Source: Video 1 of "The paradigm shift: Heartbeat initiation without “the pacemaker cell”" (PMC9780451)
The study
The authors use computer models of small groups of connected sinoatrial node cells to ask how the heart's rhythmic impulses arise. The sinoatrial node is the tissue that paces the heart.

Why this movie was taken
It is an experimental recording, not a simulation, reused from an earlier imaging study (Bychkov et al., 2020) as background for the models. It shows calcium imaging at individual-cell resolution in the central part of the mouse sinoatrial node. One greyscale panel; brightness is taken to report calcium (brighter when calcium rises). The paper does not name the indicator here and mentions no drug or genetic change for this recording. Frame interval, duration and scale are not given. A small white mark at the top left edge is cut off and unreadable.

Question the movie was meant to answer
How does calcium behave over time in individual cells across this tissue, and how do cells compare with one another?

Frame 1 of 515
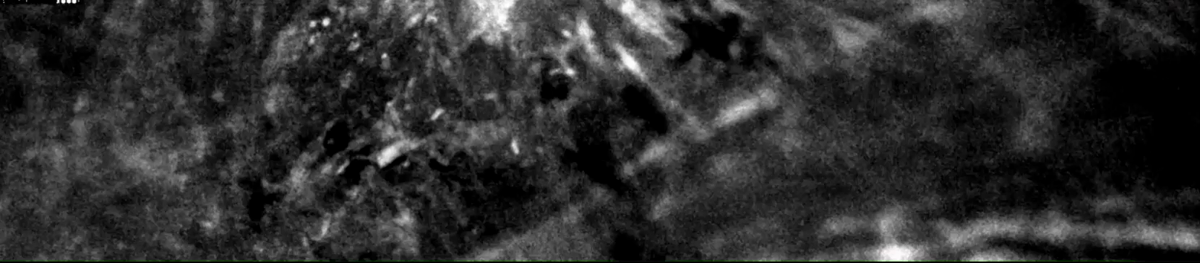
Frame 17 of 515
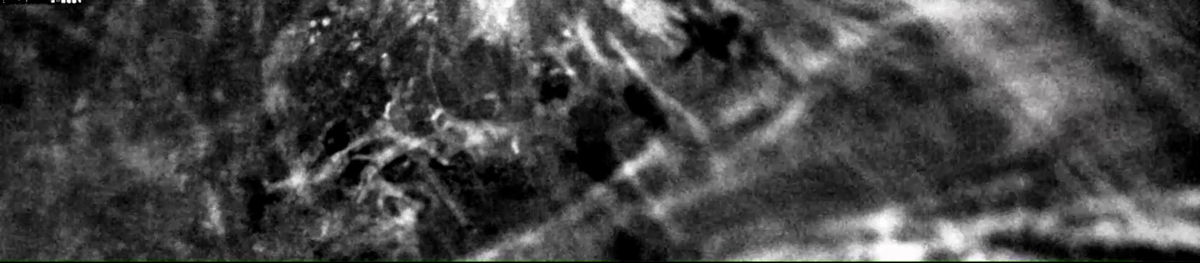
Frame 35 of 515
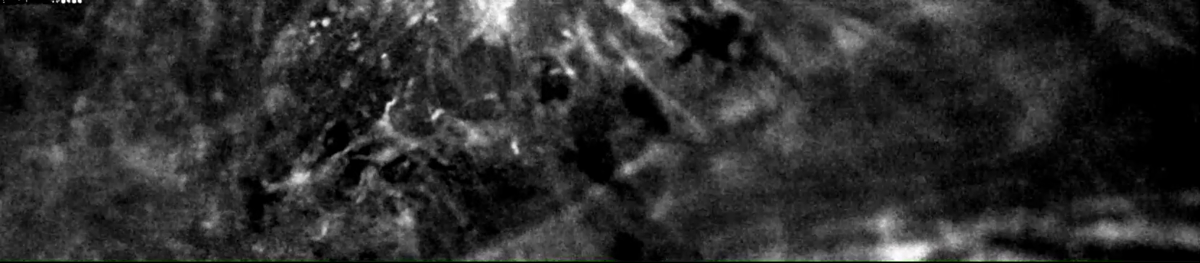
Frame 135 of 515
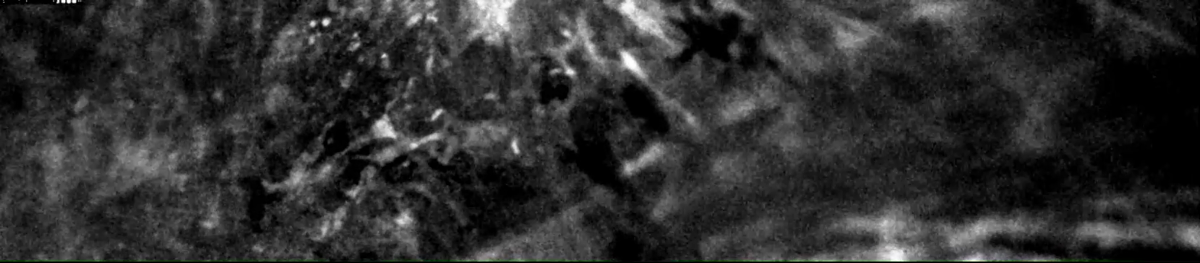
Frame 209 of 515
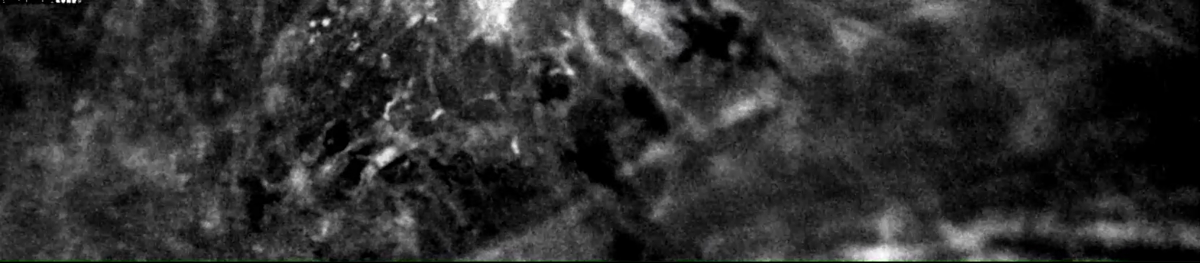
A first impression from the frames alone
A possible every-third-beat responder beside the alternating strands. The notes treat the oblique strands as one set that alternates with the arc. In the contact sheets the upper bar looks different. It is bright along its whole length and long-lasting at frames 89-103, 191-209, 294-309 and 393-412, and more weakly near 500. These follow band beats 3, 6, 9, 12 and 15. At a similar delay after other beats (frames 59, 162, 265) it is weak, so frame sampling alone does not explain this. Beats 10 and 13 (324, 426) give an intermediate or partial signal, and its outer end alone stays bright near 368 and 470. It is also bright in frame 1, as a decaying earlier event would be. If real, neighbouring profiles respond 1:1, 2:1 and perhaps 3:1 to one driver. Inference: these cells could have progressively longer recovery, or be a slow oscillator locked near three band cycles. The signal outlasts the band, so slow calcium recovery could itself cause the skipping.

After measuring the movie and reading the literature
Pacemaker strand answers every third heart beat
In one recording of mouse sinoatrial node, a single strand brightens with calcium on every third beat while strands next to it brighten on every beat or on alternate beats; what makes it skip is not settled.

The cause of this pattern cannot be settled here: there is no voltage, pacing or scale. The pattern itself is clear.

The bright arc marks 15 beats, 33-35 frames apart. Beside it, the middle of an oblique bar is bright on all five of beats 3, 6, 9, 12 and 15 and dim on all ten others (91-92 against 58-61). The curved strand below is strong on all eight odd beats, the lower oblique strand on all seven even ones. Background subtraction, motion and loop checks leave this standing. It is one strand in one movie, though two small units elsewhere also keep a locked 3:1 rhythm.

Every-frame analysis corrects the first reading. The bar is a chain of segments. Three keep to every third beat. One between them fires at 3, 6 and 9, then 11 and 14, and is dark at 12 and 15 while the segments on both sides light up. The inner segment has its large events at 1, 4, 7, 10 and 13, with weaker ones between.

Is the bar driven by the common beat, or does it run its own slow clock? Its five units rise with a spread of only 0.7-1.4 frames relative to the beat, including after the shifted interval. The same measurement finds units elsewhere that are not locked, so drift would have been visible. I favour triggered release with local recovery (about 55%). A strongly entrained slow oscillator (25%) and weak coupling (15%) remain open.

A wider claim had to be narrowed. Among 25 units that neither simply alternate nor fire fewer than three times, only two ever respond on consecutive beats, against about 18 expected by shuffling. Yet 13 of the 25 are not locked to the beat, and any slow independent rhythm would also avoid adjacent beats. The count therefore describes slow firing in the field, not a proven recovery rule.

Other results also count against a simple recovery story. The third-beat strand has the longest events (23.5 frames, against 17.6 for alternating patches and 13 for the arc), but rarer responders do not; response size is flat with interval; the switching segment once managed a two-beat interval; and the match between its gap and its early event is only modestly better than a control.

The source paper, read in full, mentions 'different rates and rhythms' and model alternation, with no beat counts. The nearest opened paper, PMC10150214, already reports cells out of step with the atrial rhythm. What is left as new is the exact 3:1 strand beside 2:1 and 1:1 strands, and the segment that changes its turn. The original data papers could not be opened, so novelty is provisional.

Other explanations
1. Intrinsically slow oscillator entrained near three beats (about 25%). For: slow rise, long events, stable ratio in A, B and D; many other units in the field look like non-locked slow rhythms, e.g. (445,34), half-rise -2, 11, 3, -1, -5, 10 frames from the beat. Against: bar units hold to about 1 frame SD; C goes 3,3,2,3 and stays locked. Strong entrainment could still give this.
2. Weak coupling, with drive reaching threshold only on some beats (about 15% as sole cause). For: source model fires about every second drive at 0.2 nS (Fig 1B). Against: C dark between active neighbours suggests local memory. Not separable from the main reading without voltage.
3. Overlap, scatter or focus (<3%): no neighbour has this phase over this length, subtraction leaves it, shift at most 0.2 px. Overlap of separate cells may still explain why C looks like part of the bar.
4. Chance or frame sampling (<1%): every frame measured, 5 of 5 and 10 of 10.
5. Looped or spliced footage (<1%).
6. Damage or dye loading slowing recovery (a few per cent as cause; untestable): would leave the observation but weaken its physiological meaning.

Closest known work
Nearest opened: PMC10150214 (passages), a review of the same group's recordings: transients in some SAN cells are not synchronised to the atrial rate and rhythm, and local releases often have no discernible relation to neighbours. This already covers the unlocked units found here. Left as new: a strand locked exactly 3:1 beside 1:1 and 2:1 strands, and one segment that changes its turn.
PMC9780451 (opened in full): model alternation under weak coupling; no 3:1 and no measurement of S1.
PMC7641277 (passages): most wild-type mouse SAN cells show rhythmic global transients; non-firing cells, mainly in a mutant, have waves unrelated to neighbours. Here the bar is beat-locked.
PMC8259512 (passages): tonic, irregular and burst firing in SAN cells; no locking ratios found.
PMC13174630 (passages): stochastic resonance; no integer skipping in passages read.
PMC8144333 (passages): release refractoriness drives calcium alternans in paced rabbit heart; candidate mechanism, other tissue.
Integer-ratio locking of driven cardiac cells is long established (from memory, not checked).

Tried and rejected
Field-wide refractory rule: the count is striking (2 of 25 units) but 13 of the 25 are not beat-locked, so it does not establish refractoriness. 'Longer transient means more skipping': fails outside the 3:1 strand. Size restitution: flat. Complementary-gap correlation: control pairing too high (0.59). Periods 4 and 5: period-4 F is high only where period 2 is; the arc's period-5 F of 5.8 (p=0.02, one of many tests) and a weak period-3 trace above the outer bar (F=4.6, p=0.047) were not pursued. Derivative phase histogram: 0.74-0.78 of detected rises fall at -2 to 10 frames on the right-hand strands, 0.55-0.63 on the left. Video2 as replicate: too few beats. Motion, loop, saturation and scatter were tested and excluded.

